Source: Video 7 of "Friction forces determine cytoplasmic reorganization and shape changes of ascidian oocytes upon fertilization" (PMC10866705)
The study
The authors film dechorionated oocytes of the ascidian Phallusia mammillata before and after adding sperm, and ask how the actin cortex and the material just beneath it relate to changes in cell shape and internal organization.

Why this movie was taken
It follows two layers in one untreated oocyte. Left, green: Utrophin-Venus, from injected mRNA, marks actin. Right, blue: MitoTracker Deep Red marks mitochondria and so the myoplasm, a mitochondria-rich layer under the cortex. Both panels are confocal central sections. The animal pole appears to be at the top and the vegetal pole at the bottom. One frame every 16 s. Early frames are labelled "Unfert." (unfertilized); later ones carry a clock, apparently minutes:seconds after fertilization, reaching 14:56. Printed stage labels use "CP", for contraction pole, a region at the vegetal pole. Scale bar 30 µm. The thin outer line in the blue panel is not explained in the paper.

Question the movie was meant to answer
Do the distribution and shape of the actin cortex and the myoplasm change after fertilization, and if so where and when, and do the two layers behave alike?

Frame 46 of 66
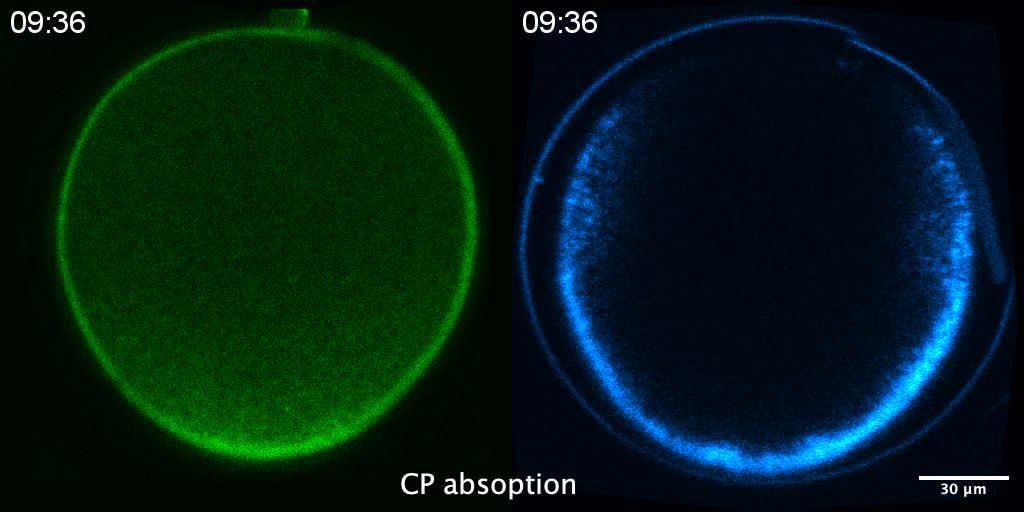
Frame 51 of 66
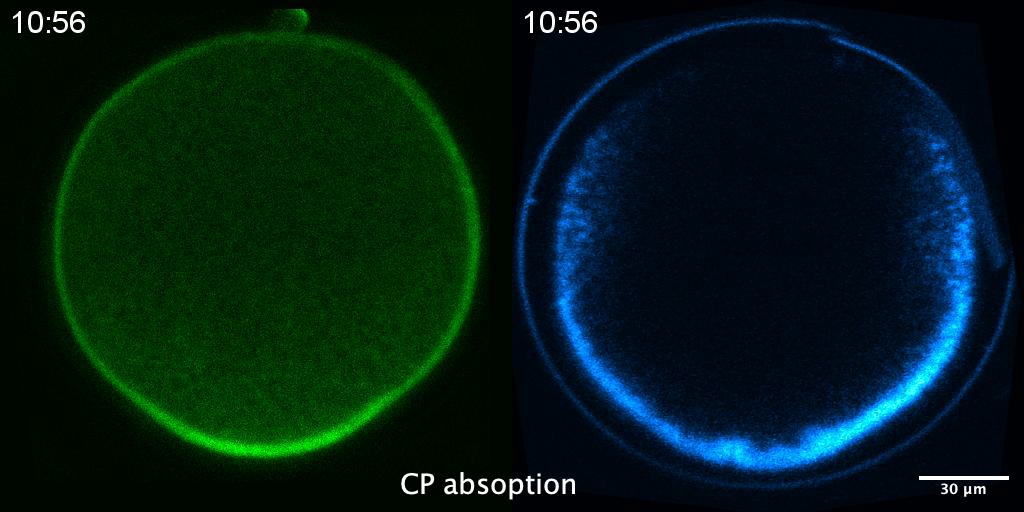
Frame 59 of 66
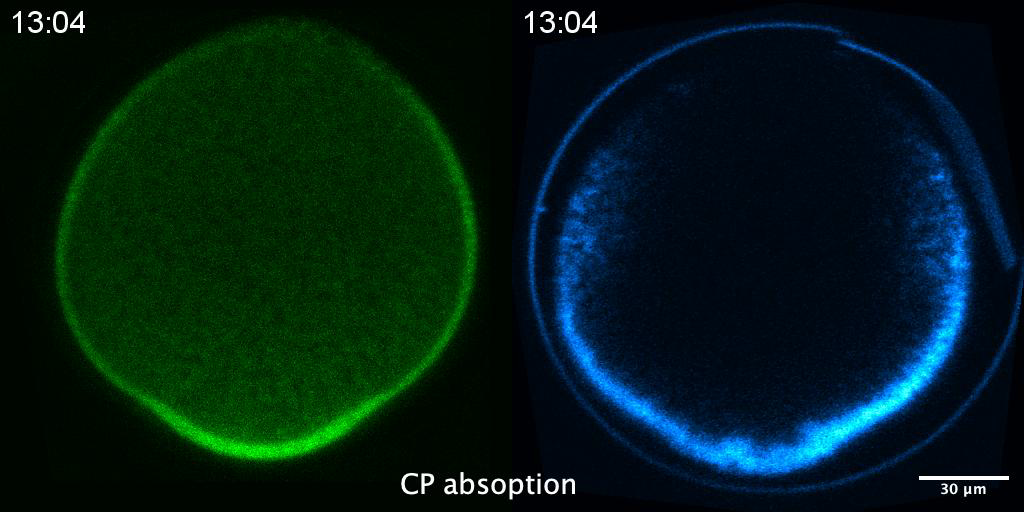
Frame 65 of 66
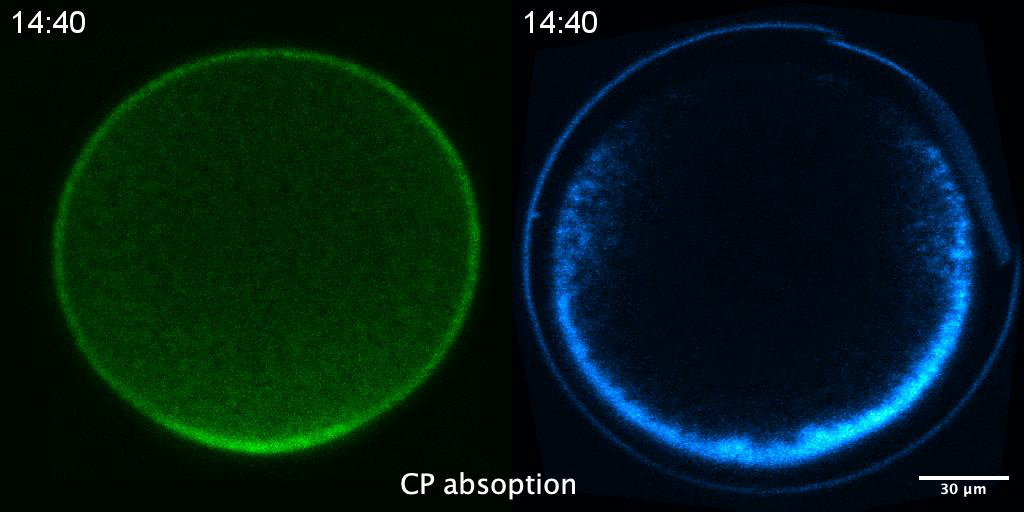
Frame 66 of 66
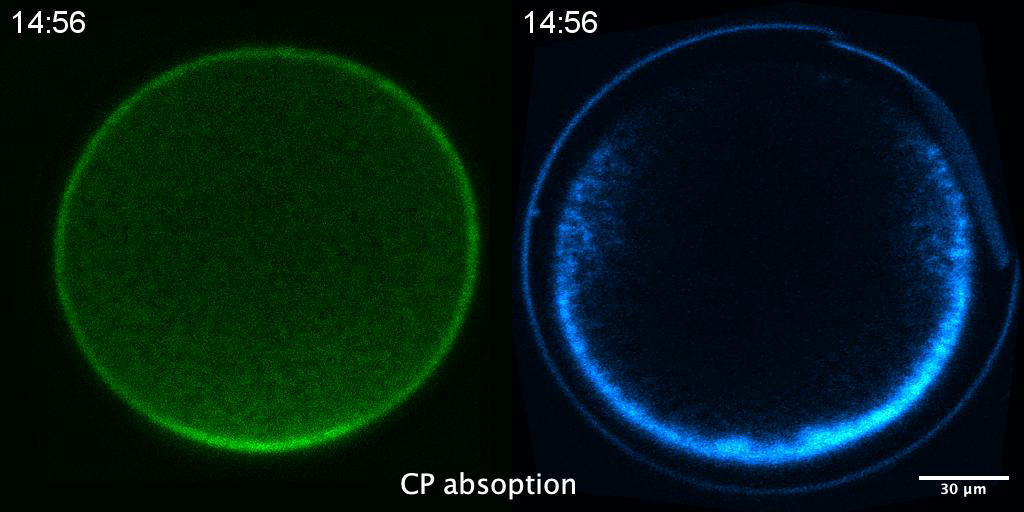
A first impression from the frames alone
The vegetal cortex contracts again in at least two pulses after the contraction pole is absorbed. Frames show: after a near-circular outline at about 09:20 to 09:36, the vegetal flanks taper and a weak bulge appears near 10:56 to 11:12 and relaxes by 12:16. A stronger one develops from 12:48 and peaks near 13:04 to 13:20, with a brighter Utrophin-Venus cap each time. The printed label still reads absorption throughout, so the background does not describe this return. The second pulse is larger than the first, so this is not a simple damped relaxation. Established: other ascidian eggs show a later series of calcium oscillations around meiosis. Inference: these may drive the pulses here.

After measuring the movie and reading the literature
One sea squirt egg contracts again later
About 12.5 to 14 minutes after fertilisation, when this one sea squirt egg has almost rounded up, it briefly lengthens and re-forms a bright, tapered lower pole before relaxing, like a small repeat of its first contraction; only 1 of the 3 eggs filmed long enough shows this clearly.

Fertilised Phallusia eggs contract toward the vegetal pole, form a protruding contraction pole, then absorb it. The first reader saw two further contractions after absorption. I find one clear late contraction, in 1 of the 3 untreated oocytes filmed to 14 min, and one event that mostly belongs to absorption.

The evidence against comes first. Of the two other eggs filmed long enough, Video 1 lengthens only from 1.060 to 1.076 without a bulge and Video 3 stays round from 13:20 to 14:08. Mean aspect ratio and mean myosin in the paper show no late peak. Calcium, tension and 3D tests could not be run.

In this oocyte the late event is real. At 12:16 the egg is nearly relaxed (height/width 0.977, pole curvature 0.98). By 13:04 it has lengthened to 1.051 with a tapered pole, and by 14:24 it is at 0.957. The vegetal actin rim rises from 96 to 122 and falls again, while the lateral rim stays flat and the animal rim dims slightly. The myoplasm outline, measured separately, narrows at the same time with steady sharpness. Section area barely changes. The outer line shifts about 9 px then, which weakens the fixed-box myoplasm measure but not the shape measures. The order of events resembles a small version of initiation.

The earlier event needs correcting. At 09:20-09:36 the egg is not near-circular; it is close to its longest, and pole curvature never becomes round before 11:12. The egg elongates as the old pole loses actin, then the cap re-brightens by about a fifth as the egg rounds. Elongation and rounding during absorption occur in 4 of 4 other untreated or DMSO oocytes. The re-brightening is not confirmed there. Nor is the late pulse larger in shape: both peak at 1.05.

The paper calls this stage slow retraction, and the passages I read do not mention renewed contraction. Its figures hold hints: a late vegetal-directed actin flow band and animal-directed bulk flow at 13 min. Figure 4 and some others were not opened.

My best explanation is a weak return of cortical contractility in this egg, about 60% likely. Calcium waves of meiosis are a reasonable trigger, known to me from memory and a cited title, but untested here. Longer films of many single eggs with calcium, myosin and shape would decide it.

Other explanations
1. Focus, section-plane, rotation or stabilisation change. FOR: polar body leaves the view near 12:16, area falls about 5% before that, outer line shifts about 9 px during the pulse. AGAINST: a shift alone does not lengthen and narrow the egg; area changes under 1%, sharpness is flat. About 0.15 for the late pulse; higher for the intensity part of the earlier event.

2. Ordinary CP absorption explains the earlier event. FOR: mean aspect ratio has a broad maximum near 9 min, and 4 of 4 other untreated or DMSO oocytes elongate then round. In Video 4 the vegetal signal does not re-brighten as it rounds. AGAINST: here the cap re-brightens by about 20% after 10:24. About 0.65 for the earlier event; does not explain the late pulse.

3. Second polar body formation or a local animal change. FOR: the animal outline bulges and dims at 13:04. AGAINST: no second polar body is seen, the strongest change is vegetal, and it relaxes within about a minute. About 0.1.

4. Passive recoil of the stiff myoplasm. AGAINST: a clear trough, then an elongation as large as the one before it, with new cap actin. About 0.1.

5. A peculiarity of this injected, dyed, imaged oocyte. FOR: not seen in the other two filmed long enough. AGAINST: nothing measured excludes it. It is compatible with an active pulse, so it is not given a separate share.

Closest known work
Nearest opened: PMC10866705 (passages and figures). Same cells and stages; it plots elongation during absorption and, unremarked in the passages read, late flow features. What is left as new: a discrete second contraction after a clear trough, seen in one oocyte.

PMC7760350 (opened in passages): ascidian polar bodies; its reference list gives McDougall and Sardet 1995, 'Function and characteristics of repetitive calcium waves associated with meiosis'. That paper was not found or opened. From memory it and related work describe a second calcium-wave series between the polar bodies, with a vegetal pacemaker at the contraction pole, and older work linked such waves to shape changes. A lead, not a test; it makes true novelty unlikely.

PMC8884010 (opened in passages): only the first actin-driven contraction (within 5 min) and the later microtubule phase; no pulses in the passages found.

PMC5640700 and PMC11520962 (abstract openings only): later cortical ER and microtubule events; not the same.

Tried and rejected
Pulse count from pole curvature alone: it stays high until 11:12, so does not separate the earlier event from the old CP. Flank-minimum curvature: too noisy. Brightfield tracing of Video 2 panels: DMSO fails around frames 9-16 (only late frames used), nocodazole jumps at the animal protrusion, LatB jumps to 1.00-1.05 after 09:20 on surface irregularities, and CaMypt values were lost to output truncation, so none is a clean negative control. LatB up to 09:04 is flat (0.915-0.957) and the paper shows it flat throughout. Vegetal signal in Video 3 changes only from 23 to 26-27 as it rounds (wide ring) and in Video 4 falls (projection), so a cap re-brightening is not confirmed in other eggs. Frozen frames near 08:00-08:16 (Video 3 frames 41-49, Video 4 frames 40-47) were ignored as time points.

